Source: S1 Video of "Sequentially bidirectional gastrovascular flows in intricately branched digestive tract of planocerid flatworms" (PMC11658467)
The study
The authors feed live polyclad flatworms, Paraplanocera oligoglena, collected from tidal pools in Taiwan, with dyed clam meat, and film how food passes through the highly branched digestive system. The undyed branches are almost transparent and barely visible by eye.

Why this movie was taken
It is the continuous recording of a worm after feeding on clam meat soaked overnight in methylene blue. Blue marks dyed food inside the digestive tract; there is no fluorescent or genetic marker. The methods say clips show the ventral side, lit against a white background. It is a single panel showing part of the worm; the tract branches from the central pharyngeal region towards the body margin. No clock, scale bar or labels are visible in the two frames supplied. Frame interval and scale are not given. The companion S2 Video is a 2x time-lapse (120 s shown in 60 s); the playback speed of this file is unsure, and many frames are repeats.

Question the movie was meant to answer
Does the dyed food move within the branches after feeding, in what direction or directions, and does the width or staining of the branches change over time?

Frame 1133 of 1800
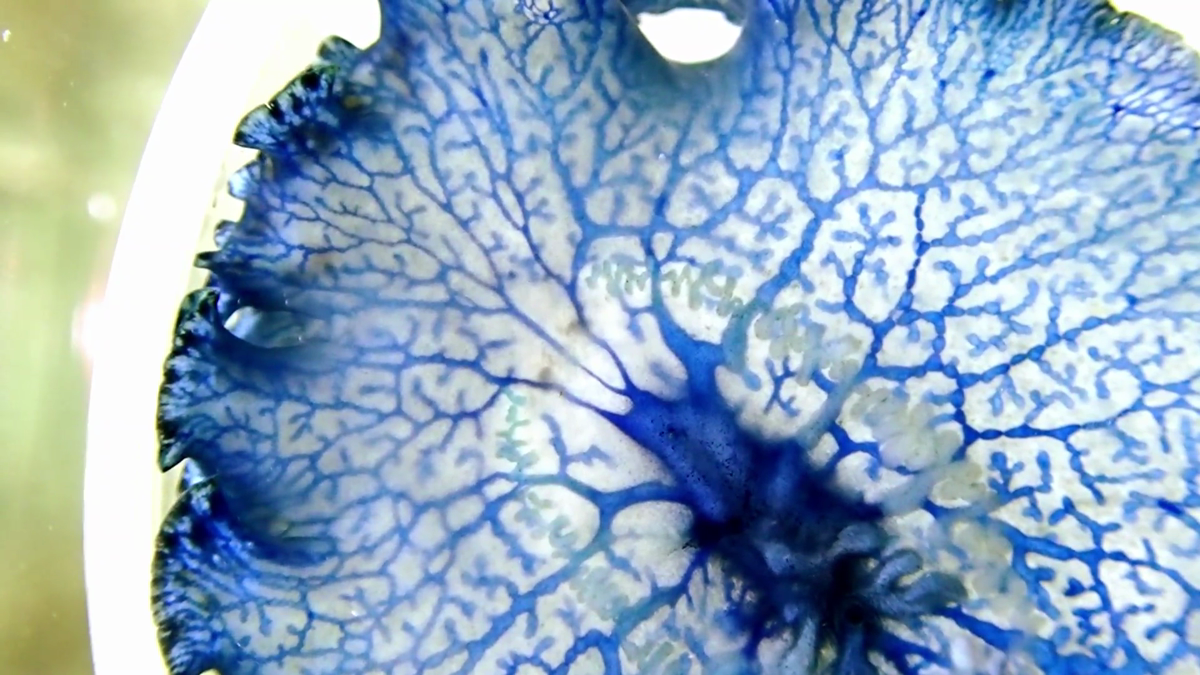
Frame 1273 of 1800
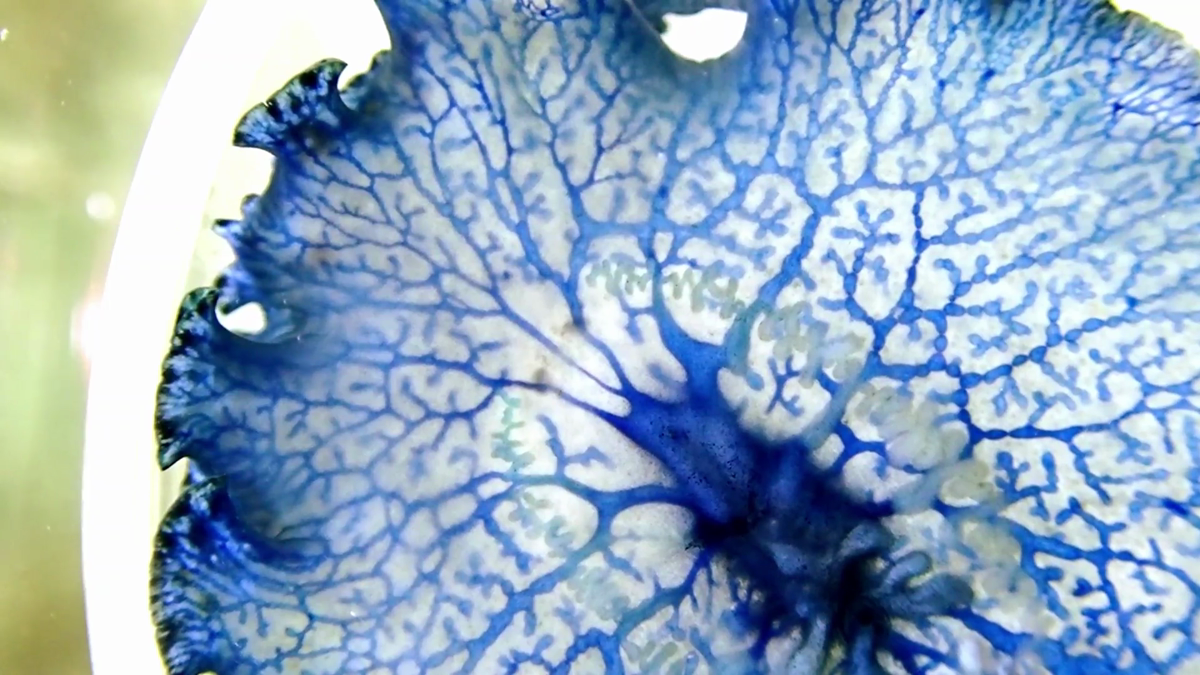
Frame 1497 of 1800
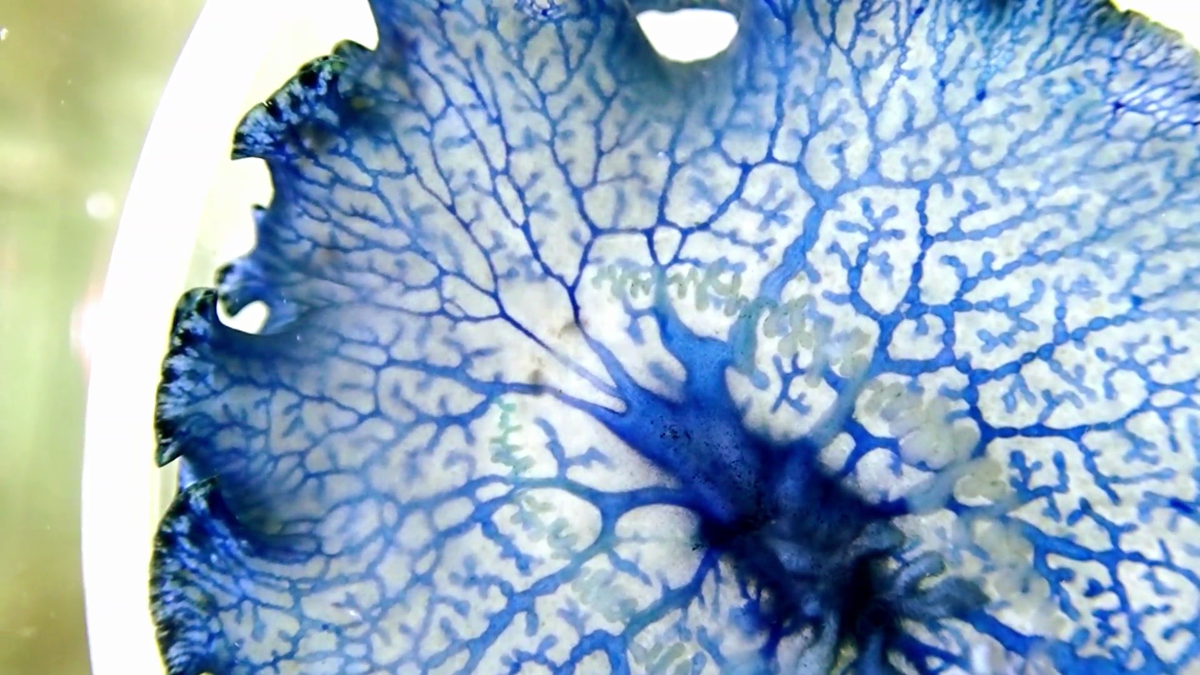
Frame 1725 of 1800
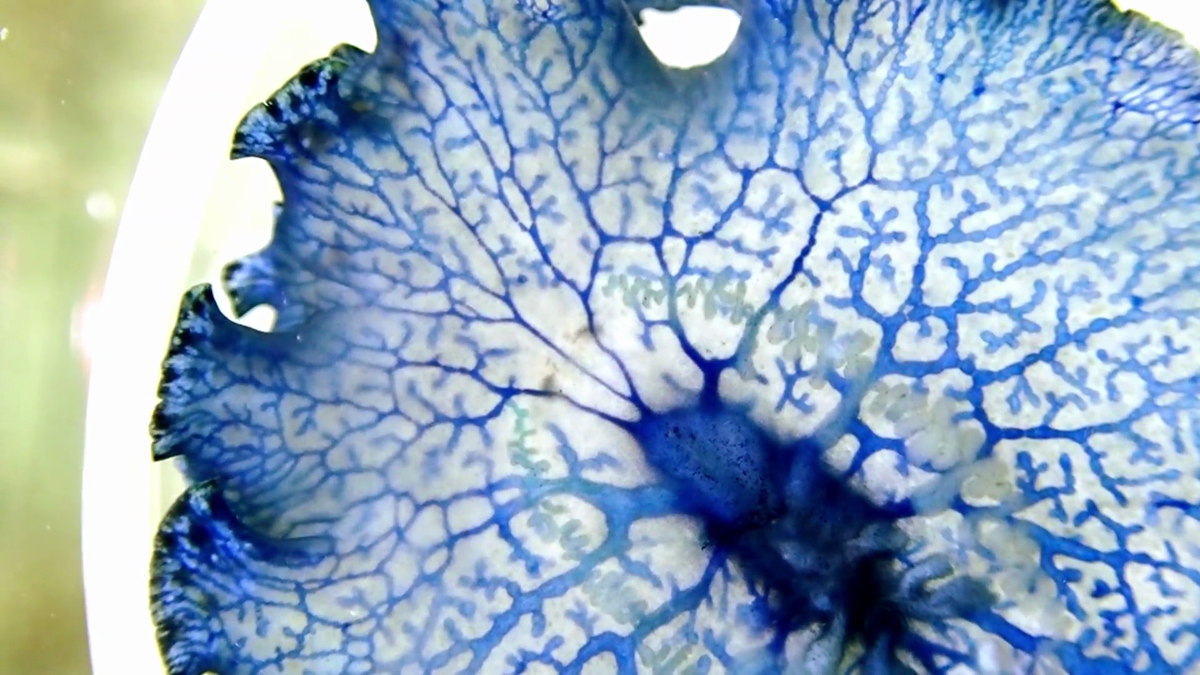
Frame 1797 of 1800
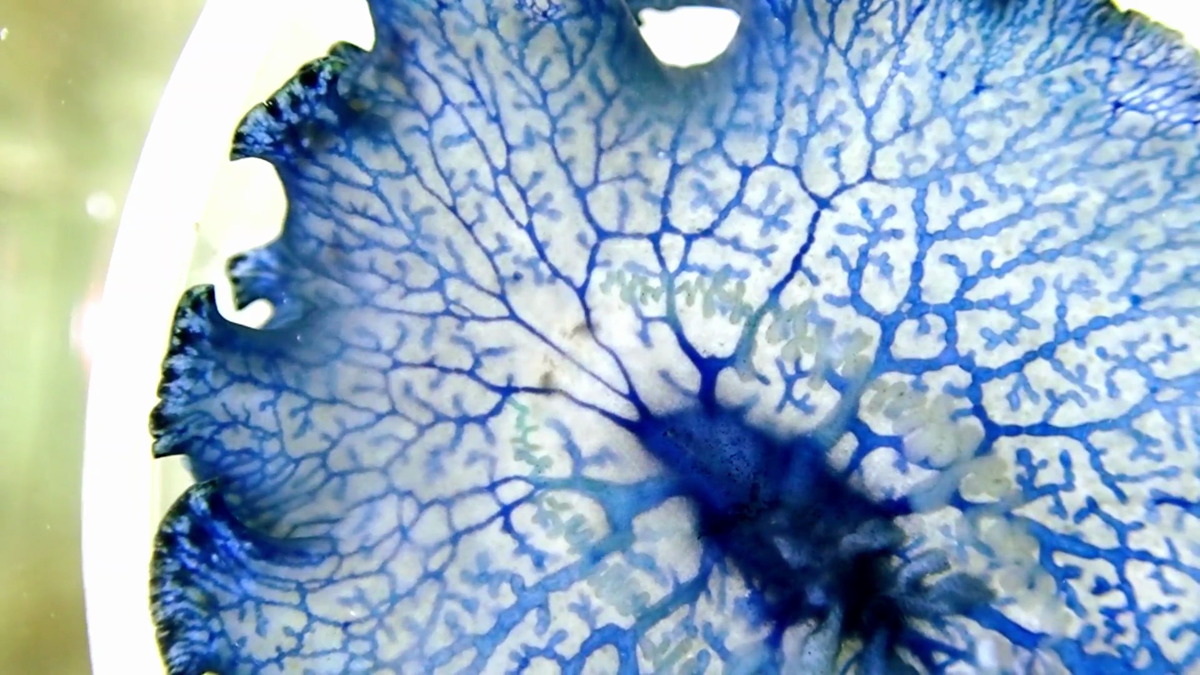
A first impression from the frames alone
Branches empty inward in sequence, the intestine rounds up as a chamber, then it discharges through a different open outlet. Seen: outer stretches of the trunks facing the margin narrow first, then the branches near the undyed coils, the two fork arms and the neck. A dark patch in one arm (1540-1591) is gone from it by 1643-1694 as the arm shuts. The intestine changes from a wedge with wide outlets to a rounded chamber (1694-1745), then flattens by 1797, while the lateral trunk goes from slim to broad and pale. Known: a blind gut without blood vessels must both distribute and return contents through the same tubes. Inference: the intestine acts as a central pump with selectable outlets, collecting from one set of branches and filling another, so circulation is possible without one-way tubes. Only one full large cycle is recorded.

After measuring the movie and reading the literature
Flatworm gut collects food, then switches exit
In one filmed flatworm, whose blind branching gut also distributes food, the front of the central intestine took in food as one set of branches squeezed inward, swelled, then shrank while a dark clump left by a different branch; earlier in the film a clump had left by the first exit.

A polyclad's gut branches end blindly and there are no blood vessels, so the same tubes must hand food out and bring it back. The first reader proposed that the intestine collects from one set of branches, swells, then discharges through another outlet.

What could not be tested comes first. Pressure, muscle activity and net circulation are not measurable here. Only one worm and one full cycle are on film, and S2 omits the centre. I tried to measure chamber shrinkage in the earlier discharge and the fit failed, so shrinkage rests on one of two discharges.

The described sequence is there. Narrowing runs broadly inward: outer loop 1360, outer and middle margin trunk about 1440, outer fork arms 1534-1555, inner arms and inner trunk end 1582-1594, neck 1687. The neck falls from 57 to 18 px while the lateral trunk goes from 20 to 53 px. A dark clump passes from left arm through neck into the intestine, and a clump leaves into the lateral trunk at about 1727, reaching its lower branch by 1798. The finder's refutation, no flow from chamber to lateral trunk, therefore fails for this event. Whether it is the same clump is unknown.

Tilt was the other refutation. Wall specks spread by about 10%, then draw in by about 20% in the best-fitted window; poorer fits gave up to 40% and I do not rely on them. The right coil stayed within 0.6%, though the coil beside the lateral trunk also shrank. Real filling and emptying is the better reading.

The start of the movie gives the reverse switch. The lateral trunk narrows from 32 to 15.5 px from its chamber end, while the neck widens and a clump resting in the intestine leaves that way. It enters the right arm, stalls and returns, and a clump then crosses into the left arm. So exits differ between phases in 2 of 2 switches. Across the whole film the two exits are only weakly opposed (r = -0.22), so this is not strict alternation.

The intestine may be a pump or a reservoir squeezed by the hidden pharynx; the lateral trunk also receives fluid from its own outer branches at about 1741. Chance timing between branches is not excluded.

The paper reports two-way peristalsis along branches and suggests valves, but its plots follow one branch series, and it argues against a circulatory role. Hydroid colonies, with pumping polyps and directional delivery, are the nearest parallel. I judge this a new case of a known kind.

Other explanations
(a) Tilt or focus of the centre with no real volume change: about 7%. For: uneven stretch, weak late fits, early fit failed, depth unseen, lower-left coil also changed area. Against: right coil within 0.6%, clumps crossing the openings, lateral trunk 2.6-fold wider.
(b) Lateral trunk filled by its own outer branches: a real contributor, under 15% as the whole cause. For: distal lateral branches narrow 18 -> 8 px at about 1741 while the lower branch stays wide or widens. Against: trunk is already widening at 1675, when the distal branches are widening too (14.5 -> 18 px), and a clump moves out from the chamber.
(c) Chamber a passive reservoir driven by pharynx, hidden gut or body wall: about 40%. For: pharynx hides the right and rear of the chamber, pharynx folds move throughout, no pressure data, shrinkage measured in 1 of 2 discharges. Against: the shrinkage is centred on the speck field.
(d) Ordinary two-way peristalsis passing a wide segment: the same process at branch level, already reported; it explains the waves but does not by itself predict a change of exit. Two switches could still be a chance phase relation between independently contracting branches: about 25%, not excluded by one cycle.
(e) Dye loss or exposure change: rejected; widths move in opposite directions in the same frames.

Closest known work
NEAREST: PMC4567339 (opened by search words), hydroid Podocoryna. Same: blind gut system, contractile polyp as pump, base can constrict, directional delivery to some stolons. Differs: colonial cnidarian, no musculature closing particular stolons, no one chamber changing exits. Left as new: a filmed change of exit at the main intestine and at one fork of a polyclad (2 switches, 1 worm).
PMC11658467 (opened; source): same worm, two-way peristalsis, proposed valves (citing Newman and Cannon 2003, seen only as cited); lacks the chamber and exit switching.
PMC4582120 (opened by search words): proposes muscular valves at hydroid polyp-stolon junctions; gated exits, but in a colony.
PMC9352040 (abstract only): branching jellyfish canals with double half-canals; structural separation instead of timing.
PMC9492717 (abstract only): reciprocating gut flow in unbranched C. elegans.
PMC5856303 (opened by search words): sea spiders have gut branches in the legs; no matching passage on transport.
Older flatworm monographs are outside the searchable set and may describe this.

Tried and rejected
Whole-file neck/lateral correlation is only -0.22, so strict alternation at all times is not supported; the opposition holds in the two switches. Chamber fit for frames 1-397 failed, so shrinkage is not shown for the early discharge. Low-correlation late fits (0.60 and 0.71-0.78 of area) dropped in favour of the 0.80 window. One clump could not be followed through a full circuit: lost in the distal left arm after about 475 and in the chamber at 1650-1725. Chamber outline not segmented because the pharynx hides the right side. No identical consecutive kept frames, but playback speed is unknown, so no rates in seconds and no comparison with the 13-18 s periods of Fig 7. S2 cannot test the claim. Searches found no flatworm report of exit switching.

